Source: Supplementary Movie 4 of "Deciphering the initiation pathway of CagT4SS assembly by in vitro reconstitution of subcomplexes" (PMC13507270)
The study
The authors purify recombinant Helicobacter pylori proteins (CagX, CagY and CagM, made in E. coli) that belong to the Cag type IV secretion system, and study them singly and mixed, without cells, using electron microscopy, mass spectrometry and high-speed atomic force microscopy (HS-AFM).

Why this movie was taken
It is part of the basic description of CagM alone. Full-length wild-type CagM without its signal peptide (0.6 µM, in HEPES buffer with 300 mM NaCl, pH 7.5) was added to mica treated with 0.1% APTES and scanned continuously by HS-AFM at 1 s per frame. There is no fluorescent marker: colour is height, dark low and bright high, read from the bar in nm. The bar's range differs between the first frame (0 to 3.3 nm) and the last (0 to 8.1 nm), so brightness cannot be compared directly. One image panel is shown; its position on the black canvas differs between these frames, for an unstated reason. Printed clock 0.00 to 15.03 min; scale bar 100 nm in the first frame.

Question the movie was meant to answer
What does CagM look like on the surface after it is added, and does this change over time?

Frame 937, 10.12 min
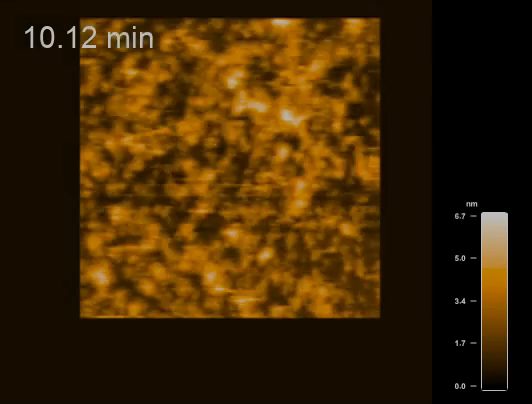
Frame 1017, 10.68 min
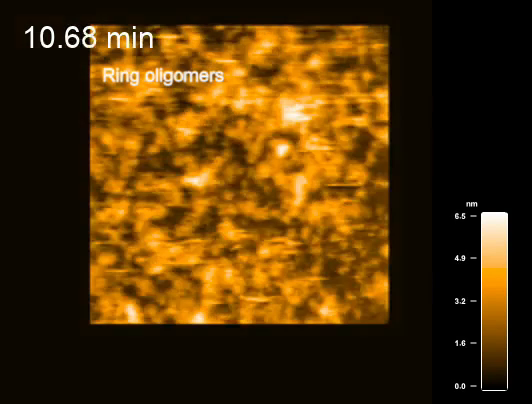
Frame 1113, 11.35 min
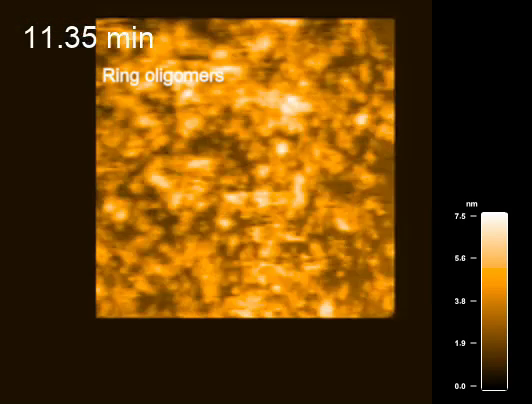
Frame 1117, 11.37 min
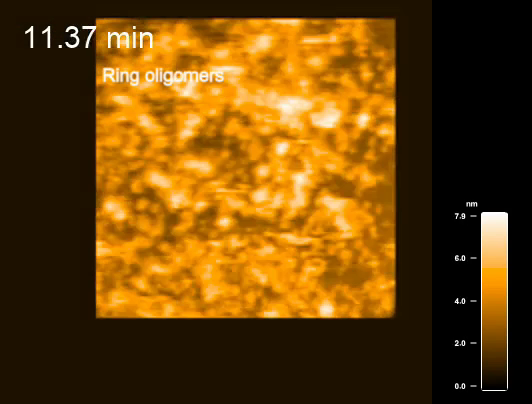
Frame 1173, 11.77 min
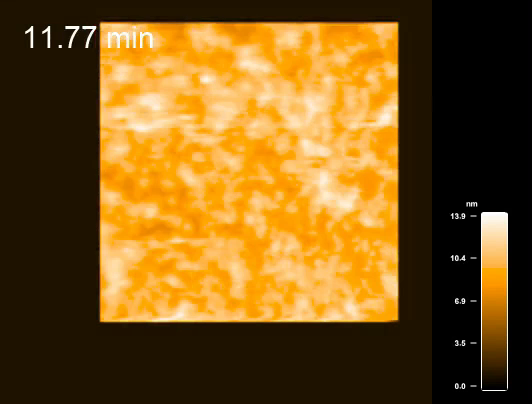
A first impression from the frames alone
One anchored particle probably lasts about five minutes and hosts two separate ring closures, at 11.18 and 13.33 min. Seen: the tall particle below the high cluster keeps its place from 10.12 to 11.45 min. After the whole field jumps by roughly 25 nm, a tall particle keeps the matching place from 11.78 to 15.03 min. Its spacing to the upright assembly below it is nearly the same before (10.12, 11.12 min) and after (11.78, 12.10 min) the jump, so it is probably one object. The notes record a ring closing at it at 11.18-11.20 min, and another around 'the small tall particle' at 13.30-13.37 min, and treat these as unrelated. If both are the same particle, CagM closes, opens and closes again at one site with a similar crest of about 21 nm. Inference: the anchor may be an immobilised CagM oligomer that templates reversible curling of neighbours. It could instead be a contaminant or coating bump that looks ring-like when loose CagM packs around it.

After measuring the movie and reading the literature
One fixed protein particle, two unrelated ring-like flickers
In a carpet of the bacterial protein CagM, one tall particle stays put for five minutes and touches two brief ring-like shapes, but these lie about 26 nm apart and such shapes were not shown to be more common beside it than elsewhere.

CagM, a protein of the Helicobacter pylori Cag secretion machine, carpets the coated mica and keeps rearranging. The first reader proposed that one tall particle persists through a sudden displacement of the field and hosts two ring closures.

What fails comes first. The two outlines do not share a site. Both touch the particle, but the first is centred 19-21 px to its left and the second 7-9 px to its lower right, so their centres are about 26 nm apart. The particle is the right rim of one and, after appearing briefly as a dot inside it, the upper-left rim of the other.

Nor was it shown to be a favoured place. In scans without printed annotations it has two strict ring events; 62% of positions tested have at least as many. Moving the changing part of the image to random offsets over the fixed map gives 3.8 hit frames on average against 8 observed, P=0.12. That leans towards an excess, but is not significant, and with one particle a modest effect could be missed. Ring outlines of this size are as frequent in phase-randomised maps (0.70 against 0.75 per scan), so many may be chance arrangements. The 13.33 min outline is among the highest-contrast candidates and may be a genuine brief ring. The decisive tests, a non-associating mutant or gentler tapping on CagM alone, are not in any listed movie.

The persistence is right. The field shifts about 25 nm between frames 1171 and 1174; just afterwards scans correlate with the earlier map at 0.57-0.59 with this shift and below 0.1 without it. Of 55 persistent peaks, 28 find a partner, against 5% at wrong shifts. The particle lands within 1 px of its former place, is the strongest fixed peak, and is detectable in 238 of 239 decoded scans from 10.12 to 15.03 min, about 3 nm above its surroundings.

It probably was not there earlier. Traced back across the unrecorded 7.65-10.12 min interval, its site was low, the hole of a loop the authors marked as filamentous. This argues against a coating bump. Whether it is CagM or a contaminant is untested.

The paper already describes CagM filaments dissociating, re-associating and forming rings. Its movie circles this particle at 11.08 min and the first ring; its review file places marked rings at 12.87-14.30 min. The Fig. 1f image could not be opened. Tip disturbance is acknowledged for CagM on CagX and documented elsewhere. Best reading: a real, long-lived particle beside two ordinary transient outlines. 'Not real' is scored for the claimed shared closure site, not for the particle.

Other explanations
1. Two different particles confused by the jump: under 2%. Registration and landmark vectors agree.
2. Anchored CagM oligomer that templates repeated ring closure: about 8%. For: bright second outline, null lean 8 against 3.8 frames. Against: P=0.12-0.15; centres 26 nm apart; 62% of sites have as many events.
3. Pre-existing coating bump with CagM packed round it: about 3%. Against: site low at 6.2-7.65 min. Tracing to the nearly bare surface (1.2-1.6 min) crosses a weak link (r=0.23, next 0.12), so is only suggestive.
4. Tip-made outlines (loosely held CagM pushed, or scan lines at 1 s/frame stitching arcs): about 12% as the main cause. Untested; the paper says continuous scanning perturbed loosely bound CagM on CagX.
Separate question of identity, not part of this sum: the particle may be a contaminant or aggregate that arrived in the unrecorded gap; I put this at about 15-20%, and no measurement here decides it.

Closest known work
PMC13507270 (source, opened): nearest. Same movie, same transient rings and dissociation/re-association, and it circles the particle and first ring. Differs in not tracking the particle. Also reports CagM repeatedly binding and leaving immobilised CagX rings, a real template, and ~33 nm crosslinked CagM rings; outlines here have smaller crests, though crest and full diameter are different measures. Left as new: only that one particle persists across the jump and touches both outlines, a detail without shown consequence.
PMC7496922 (passages opened): HS-AFM tip disrupts even streptavidin-biotin under gentle scanning; different system.
PMC11024343, PMC7511236, PMC5684232, PMC9884259 (abstract openings only): native Cag core complex, or other ring proteins by HS-AFM; leads, not tests.

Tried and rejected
Ring outline alone as a detector: scores the known rings but also many other sites per scan, and strict hits equal phase-randomised maps. Tracking within 4 px seemed to lose the particle at frames 1130-1174 (7% of scans, z 1.26); this was 3-4 px of residual drift, and with 7 px tolerance it is there at z 2.69. Tracing to the bare surface: link across frames 345-385 too weak. First ring counts included printed circles and labels; recounted on annotation-free scans, which excludes the first ring from the enrichment count. Limits: every third video frame decoded, so some scans are missing; heights come from the colour bar; 33 nulls and two events give little power.

